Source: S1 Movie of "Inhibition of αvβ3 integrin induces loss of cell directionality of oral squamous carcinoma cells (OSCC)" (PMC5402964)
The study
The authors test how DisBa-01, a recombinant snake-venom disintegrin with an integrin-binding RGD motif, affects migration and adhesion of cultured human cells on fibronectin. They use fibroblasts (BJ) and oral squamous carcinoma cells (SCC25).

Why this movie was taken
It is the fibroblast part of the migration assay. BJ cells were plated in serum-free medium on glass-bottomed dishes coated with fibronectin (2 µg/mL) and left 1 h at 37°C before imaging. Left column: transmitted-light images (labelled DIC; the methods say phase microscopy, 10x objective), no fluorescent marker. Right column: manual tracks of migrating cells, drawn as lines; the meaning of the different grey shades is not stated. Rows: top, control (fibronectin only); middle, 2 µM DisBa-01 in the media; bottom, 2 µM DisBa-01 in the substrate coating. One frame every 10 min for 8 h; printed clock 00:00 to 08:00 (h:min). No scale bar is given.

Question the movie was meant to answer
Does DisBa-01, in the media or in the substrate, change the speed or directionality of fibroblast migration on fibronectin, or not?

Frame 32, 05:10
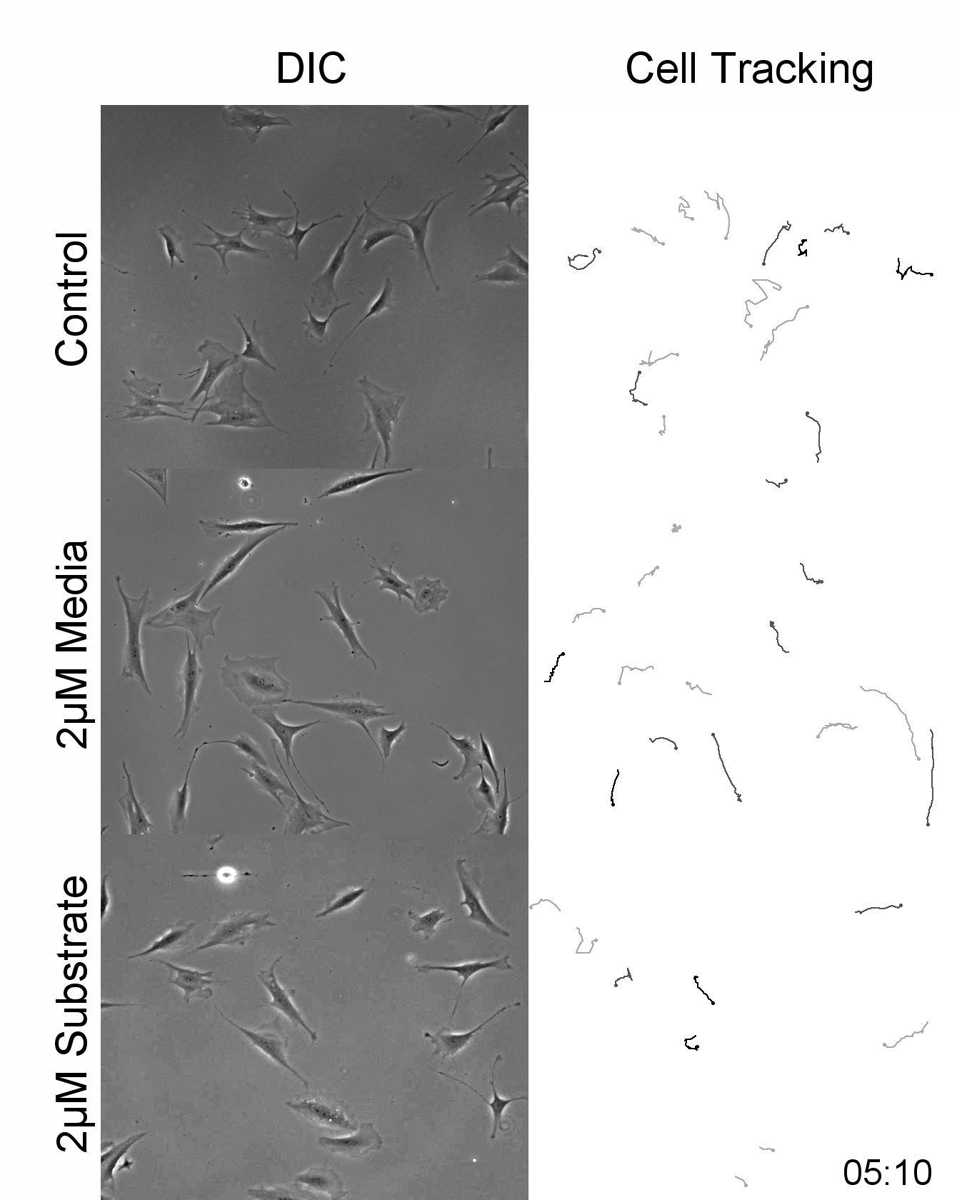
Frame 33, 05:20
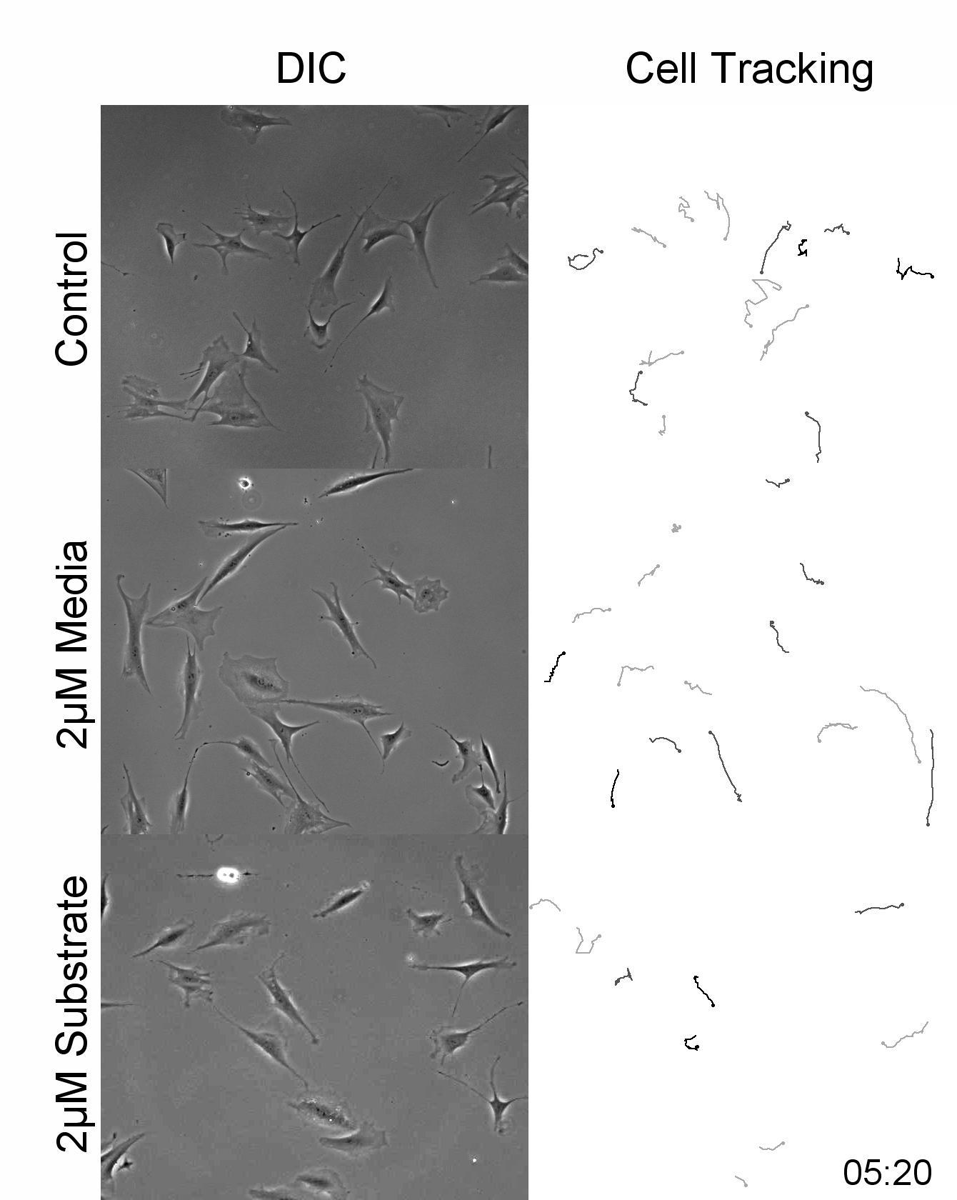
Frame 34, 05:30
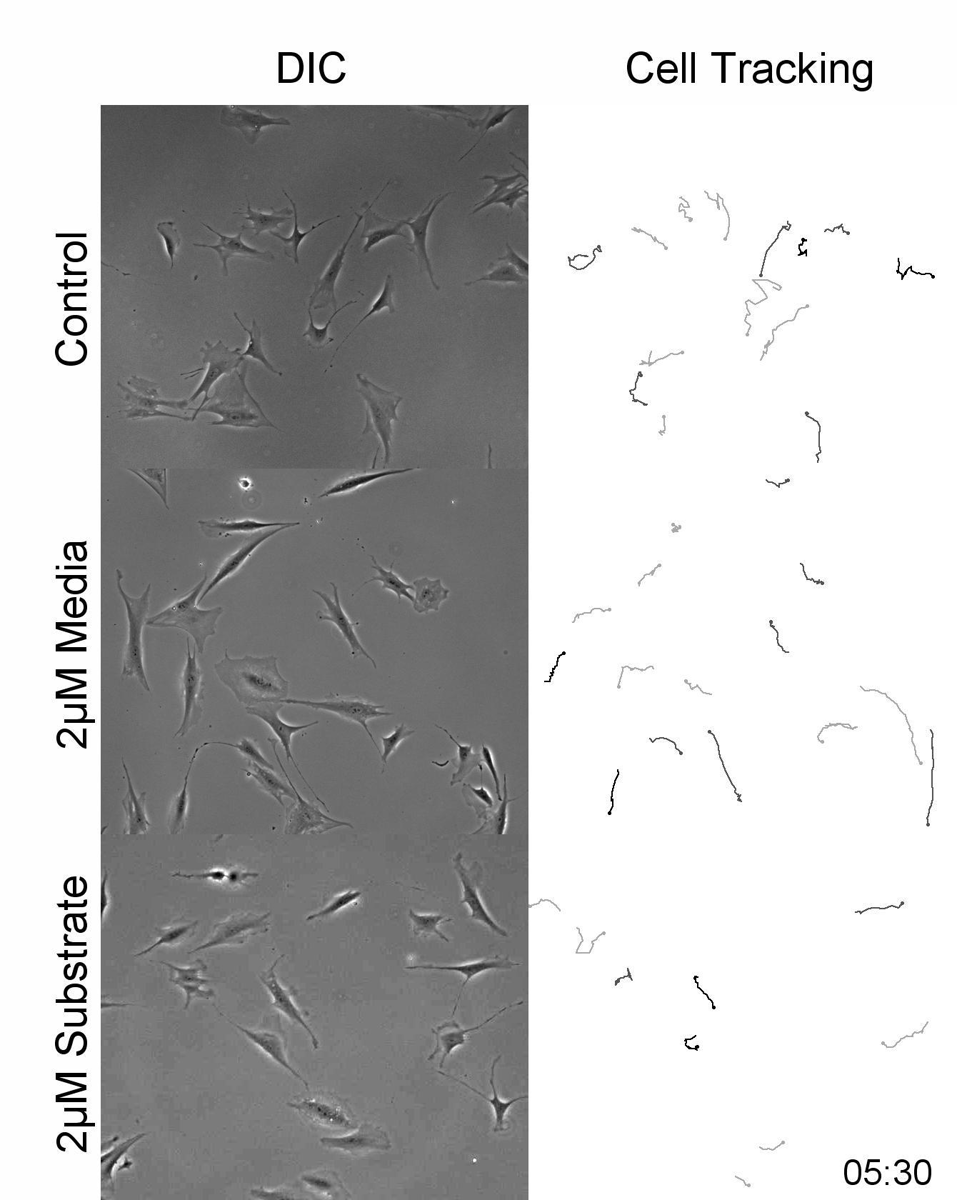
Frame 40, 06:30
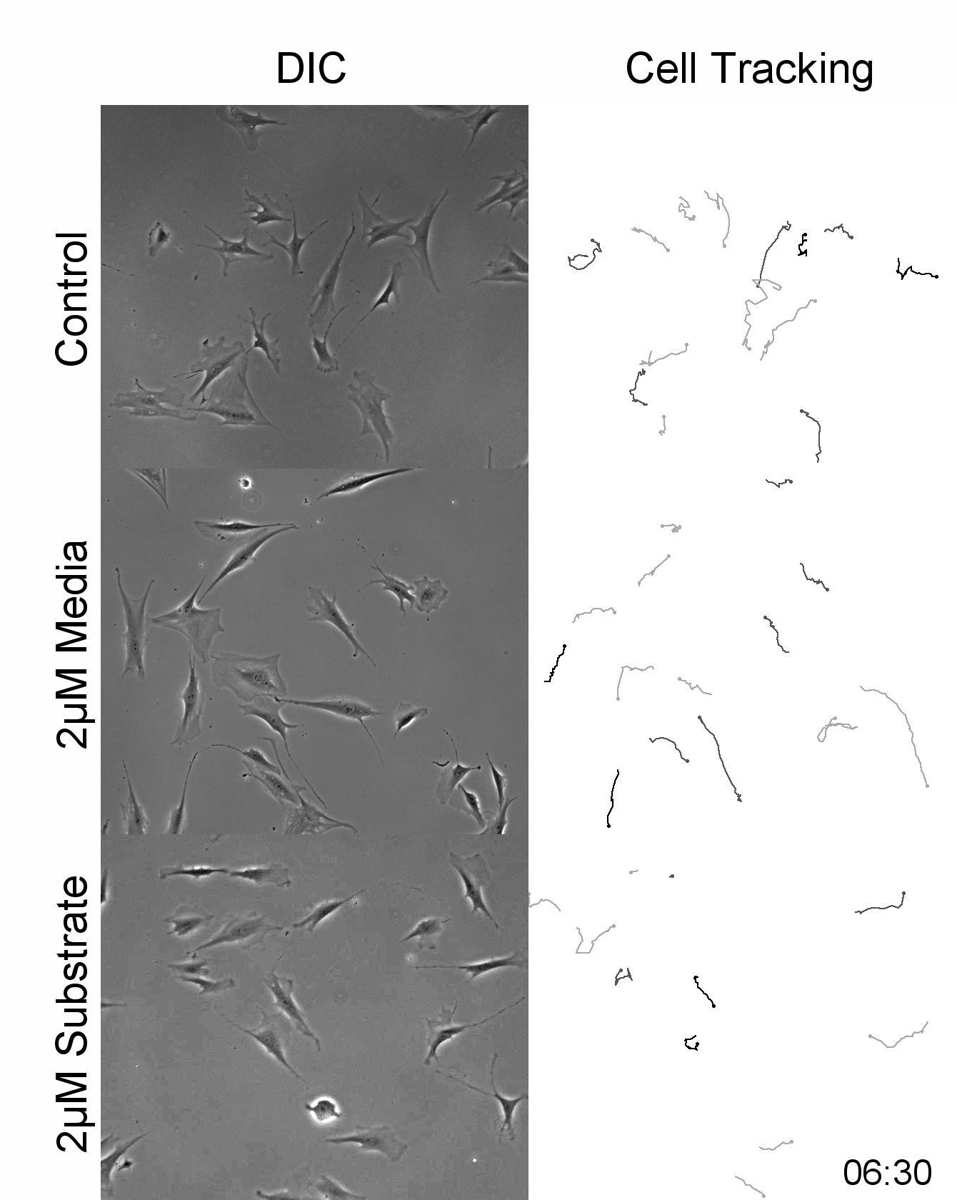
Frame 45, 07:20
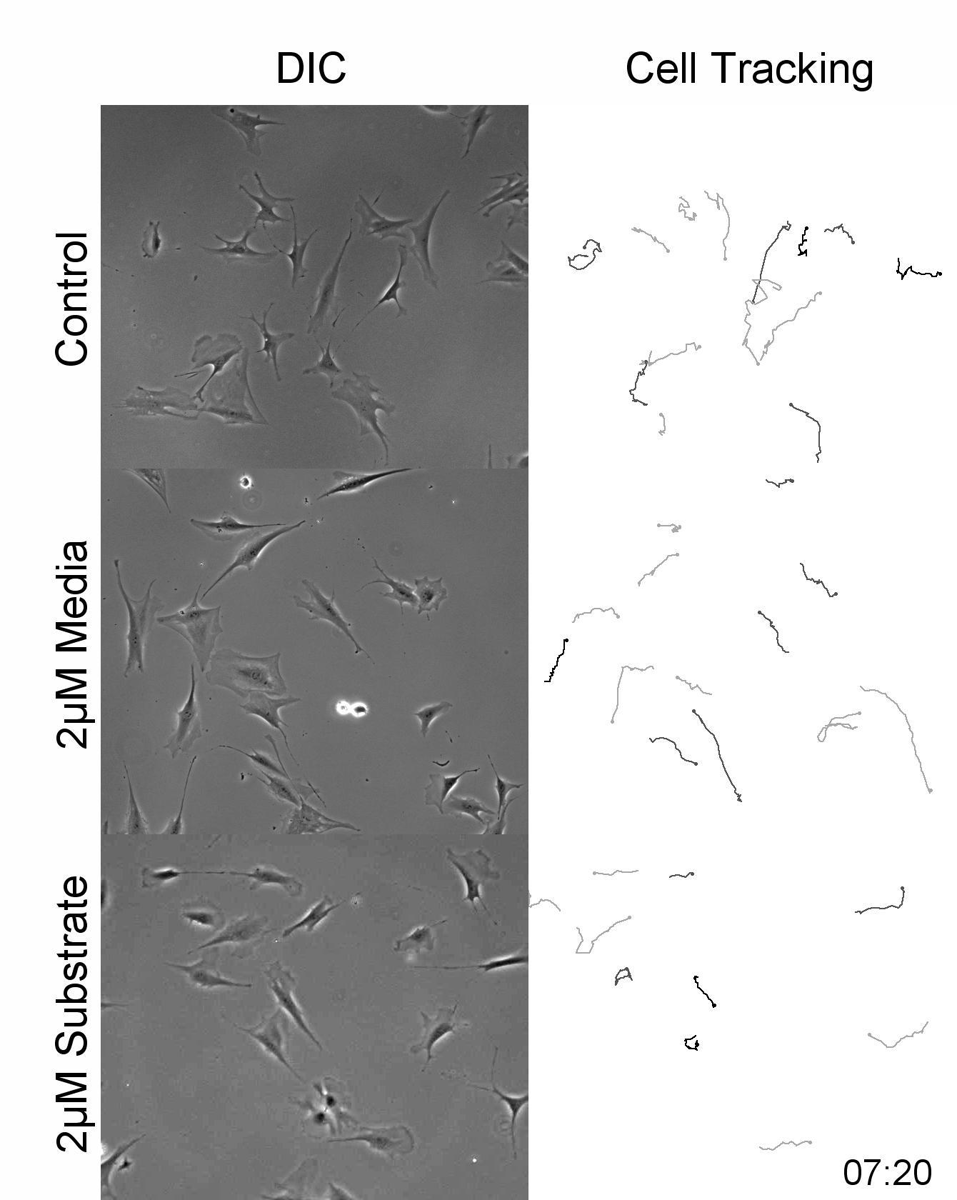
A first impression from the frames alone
An interphase fibroblast nearly splits into two parallel lobes, then becomes one body again. Seen: the cell is pinched without any rounding from about 05:20–05:30, shows two parallel lobes with a bright gap at 05:40–06:30, and is one spread body from about 06:50. Only one lobe has a recognisable nucleus. Inference: rival lamellae may have pulled on strong adhesions and almost made an anucleate fragment, with a thin bridge letting the lobes rejoin. RGD fixed in the coating could strengthen such a tug-of-war. Alternatives are two overlapping cells that were never one, or a failed late cytokinesis. Reversal over about an hour is unusual for a migrating fibroblast.

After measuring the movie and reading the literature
Fibroblast pinches into two lobes, then re-merges
One crawling skin fibroblast with a single visible nucleus thinned along its middle until it looked like two parallel pieces for about an hour and a half and then became one body again; whether it ever broke cannot be told, and because an untreated cell did something similar but weaker, the drug coating cannot be credited.

Missing first: no membrane, DNA, adhesion or force signal exists, so continuity, nuclear number and pulling cannot be tested directly, and no rates per condition were measured. The account rests on one clear cell and one weaker control cell in one movie.

The event itself is real. The cell is alone in the DisBa-01 coating row, with one visible nucleus, from frame 1, and no cell joins it. A slit forms at about 03:00-03:40 and closes by about 04:20. From 04:50 it opens again; the dark parts are separate at every threshold from 05:20 to 06:50 and one body at 07:00-07:10. There is no rounding, so this is not a division. Nucleoli stay in the upper lobe to about 06:00, and one nucleus is visible after merging. In between, both lobes are too dark to exclude a hidden nucleus.

Did it break? The darkest route between lobes reaches background level, much as between separate cells, and by eye no bridge is resolved from about 06:10 to 06:40. But threads painted into those frames at 10 or 20 grey levels were missed in 4 of 4 frames, and a real thread between media-row sisters faded to the same values. The threshold criterion also calls the cell divided again at 07:40-07:50, when it looks joined. So this test cannot decide. A surviving thin bridge is the simpler inference because the lobes re-merge promptly where they parted.

Summed darkness rose to a maximum at 06:00-06:20. Thickening of retracted lobes would do this, but it also fits, weakly, a second overlapping cell.

Competing protrusions are plausible, since each lobe bears its own right-facing lamella, but that is inference. The coating is not needed: a control cell that is one body at f1-14 forms a nuclear part and a strip without a visible nucleus, apart at the lowest threshold in odd frames f29-39 and continuous from f41. That case is weaker; neighbours touch it and the slit is shallower (saddle -4 to 0).

The source passages and Figs 1-2 report unchanged fibroblast speed and adhesions and no splitting. The nearest opened paper, PMC7265309, shows rival protrusions rupturing perturbed dendritic cells; PMC6702736 shows BJ cells parting by traction, or regressing, after failed abscission. What remains new is one example of a reversible near-split in a mononucleate fibroblast, most likely ordinary remodelling at an extreme. A membrane marker at 1-min intervals would settle the bridge.

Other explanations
1. Complete fission into nucleated and anucleate pieces, then self-fusion: 0.15. For: no bridge resolved at f38-41; saddle -1 to +2, about as for separate cells. Against: thin threads are undetectable; prompt re-merging where the lobes parted.

2. Two overlapping cells never one: about 0.1. For: two similarly dark lobes; darkness peak at f37-39. Against: one outline and one visible nucleus from frame 1; no cell arrives. A nucleus hidden in the dark lower lobe is not strictly excluded.

3. Failed or late cytokinesis: about 0.02. Against: no rounding in the 5 h before and one visible nucleus.

4. Halo or compression artefact only: about 0.03. For: halo exaggerates gaps, and the same threshold criterion also fires at f47-48 on a body that looks joined. Against: 10 consecutive frames with smooth shape change and visible thinning.

5. DisBa-specific effect (a separate question of cause): about 0.05; 1 coating cell and 1 weaker control cell, no rates.

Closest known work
Nearest, opened by passages: PMC7265309. Dendritic cells whose competing protrusions are not coordinated (nocodazole or loss of Lfc) rupture into motile pieces. Same: a non-dividing cell pulled apart by rival protrusions. Differs: leukocytes in complex geometry, perturbed, true rupture; passages read describe no rejoining.

PMC6702736, opened by passages: BJ cells on fibronectin part by traction (cytofission) after failed abscission, or their furrow regresses to a binucleate cell. Same: cell line, ligand, reversible constriction. Differs: post-mitotic, two nuclei.

Not opened, search listing only: PMC4552846 (active anucleate fragments after microneedle cutting); PMC12341899 (locomotion of enucleated cells). Self-contact membrane fusion in cultured cells is a memory lead; the search did not return it.

Left as new: one example, in a mononucleate interphase fibroblast, of a near-split that reverses in about 1.5 h.

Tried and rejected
Automated split scan over three rows: 43 control, 45 media and 21 coating candidates. In the 24 shown as galleries most are neighbour contacts or folds, so these are not rates; it did recover the target (f32).

Saddle as proof of separation: rejected. Painted threads up to 20 grey levels and a real thin thread give values like separate cells.

All-threshold two-body criterion as proof of separation: rejected, since it fires again at f47-48 on a body that looks joined.

Star-shaped dark object at x 120, y 1155, coating row: present from frame 1, origin unseen.

Control cell near x 260, y 215: deep arms, always one body by eye.

Literature searches for splitting, anucleate fragments and self-fusion: nothing closer than the papers named.

